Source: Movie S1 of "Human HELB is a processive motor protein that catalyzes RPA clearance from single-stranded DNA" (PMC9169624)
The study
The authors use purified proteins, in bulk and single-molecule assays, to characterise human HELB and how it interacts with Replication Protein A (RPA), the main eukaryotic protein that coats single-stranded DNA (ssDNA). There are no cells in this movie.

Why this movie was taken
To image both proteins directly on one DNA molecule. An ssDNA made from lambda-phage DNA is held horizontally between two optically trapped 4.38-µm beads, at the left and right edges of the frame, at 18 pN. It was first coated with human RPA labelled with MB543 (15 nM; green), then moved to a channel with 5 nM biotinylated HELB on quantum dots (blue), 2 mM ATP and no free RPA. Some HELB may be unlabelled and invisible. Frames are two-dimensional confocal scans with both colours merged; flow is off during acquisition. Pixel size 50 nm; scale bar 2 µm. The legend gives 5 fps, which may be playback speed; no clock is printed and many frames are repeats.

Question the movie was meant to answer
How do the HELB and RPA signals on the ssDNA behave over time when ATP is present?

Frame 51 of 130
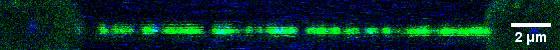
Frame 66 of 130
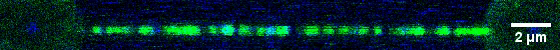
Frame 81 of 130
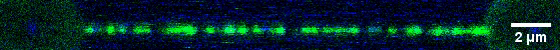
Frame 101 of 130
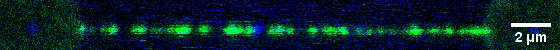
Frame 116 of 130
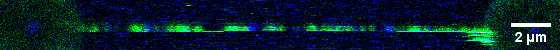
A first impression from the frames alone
One RPA patch splits into two parts that move in opposite directions, with HELB on the part going the wrong way. Seen: one patch at frames 47-51 divides by about frames 61-66. A small piece with little HELB signal moves about 0.6 µm toward the near bead. The HELB-bearing piece moves roughly 0.5 µm toward the far bead, so bare ssDNA of about 1 µm opens between them. The notes describe the backward HELB but not that its former neighbour leaves in the opposite direction. Known: a 5' to 3' motor should not reverse on one strand. Inferred options: an unlabelled HELB drives the small piece while the visible one is inactive; clearing changes local ssDNA extension and pushes both flanks apart; or one quantum dot carrying two HELBs, or HELB's proposed second ssDNA site, holds a loop that pulls the spot backward.

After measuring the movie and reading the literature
One RPA block leaves; HELB crosses its neighbour backwards
On one stretched DNA strand, a small block of the coating protein RPA moves about 0.8 µm toward the left bead onto DNA that had been cleared, while the block it left stays almost still and one labelled HELB spot (the only one of five strong HELB tracks) crosses that still block the other way.

What could not be tested comes first. There is no force trace, raw photon data, second movie, ATPase-dead HELB or mark on the DNA, so causes below are inferred from one tether.

HELB walks 5' to 3' on single-stranded DNA and clears RPA, so all motors on one strand should go one way. The first reader saw one RPA patch divide, with the HELB-bearing part going the wrong way.

The movie holds 26 different scans, each repeated five times. In a two-colour kymograph, most HELB and dark fronts run left, and the beads do not move. The split is real: a notch at frames 61-66 grows to a gap of about 1 µm by frame 111.

The two sides are not symmetric. The small piece travels 0.83 µm left, at the pace of the other motors, into pixels that had been dark. The patch it left barely moves (edge +0.22 px per scan, peak about 0.15 µm). The HELB spot moves right by about 0.6 µm, from left of the patch centre to right of it. HELB crosses the patch; the patch is not carried backward. Ten of 11 steps go right (corrected P=0.025), while four forward tracks pass the same test leftward. It is 1 of 5 strong tracks, and its last fits are poor.

An unlabelled HELB starting inside the patch explains the gap; the paper invokes untagged HELB for other dark fronts. Across the strand, 8 of 8 events where RPA re-enters cleared DNA sweep left. That suggests RPA is pushed ahead of motors, or released and rebound just ahead. Against simple pushing, total green falls by about a third from k8 to k23, and two other pieces lose about half their signal, so removal goes on too. Local stretching is disfavoured: RPA slightly lengthens ssDNA and HELB moves relative to RPA. For the backward spot, passive shifting along RPA is first, looping second, active reversal about 15%.

The paper shows stills of this movie, calls HELB unidirectional and RPA removed, and contrasts this with SSB pushing. The nearest opened paper shows yeast Pif1 pushing isolated RPA; the later HELB preprint, as read, reports clearance and loops. New here: RPA blocks reappearing ahead of human HELB, and one backward spot. The decisive test is force-recorded kymographs with single-HELB quantum dots and ATPase-dead HELB.

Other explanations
1. Local extension change pushes both flanks: about 5%. For: some gap trailing edges creep right (+0.56, +0.34, +0.27, +0.22 px/scan), but one goes -0.16. Against: HELB moves relative to the patch by about 10 px; Fig. S5C-D shows RPA slightly lengthens ssDNA, little near 18 pN, so clearing should not lengthen a gap. Those curves used free RPA, unlike the movie.
2. Loop or two HELBs on one QD: about 20%. For: HELB loops ssDNA (Figs 4, 5E-F, S9); the OB fold is needed. Against: neighbouring RPA edges stay still; QDs were in 5-fold excess. Needs the force trace; not available.
3. Blinking of successive HELBs: about 10%. For: variable brightness, broad late fits. Against: one compact spot k10-k19 with steps of 0.3-1.9 px; line score peaks on a straight line.
4. Leftover complementary strand: about 5%. For: the paper checks ssDNA by force curves only, not shown for this tether. Against: continuous RPA cover at the start.
5. Active backward walking: about 15%. For: step test. Against: unidirectional data in both HELB papers, no clearing in its wake.
6. Drift, green-to-blue bleed: rejected (other bright patches have blue 42-45 against 111-155 here). Colour compression of the video could still blur blue edges by a pixel or so; not tested.

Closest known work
PMC10279920 (yeast Pif1 on ssDNA curtains, opened by keyword): nearest. A 5' to 3' SF1B motor strips RPA and pushes isolated RPA molecules over long distances. Same: RPA carried forward by this class of motor. Different: yeast proteins and few RPA left; here human HELB, and whole blocks on a densely coated strand. It cites earlier pushing work not opened.
PMC9169624 (source, opened): same assay; reports one-way HELB, removal and invisible motors; not RPA re-entry or a backward spot.
PMC13404968 (2026 HELB preprint, opened in parts): unidirectional HELB, RPA displacement, looping by the OB fold; no pushing or reversal in the parts read.
PMC7797033 (RECQ5, keyword search only): no such passage. PMC7065910 (BLM, search result only): bidirectional unwinding from a nick, where both strands are present.
Left as new: human HELB carrying or re-depositing RPA ahead of it (8 events, one DNA), and one backward HELB spot.

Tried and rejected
Drift (bead edges). Bleed-through. Stretching that pushes both flanks. The patch carrying HELB backward. Chance blue noise (shuffled rows). The first line scan clipped bright values, so its score did not separate slopes; it was repeated unclipped. Some tracks of other RPA pieces jumped or merged (P304, P262, P430) and are not used. Absolute speed is not given: scan time is not stated (2-3 s per scan is only inferred from the paper's 82 nt/s).

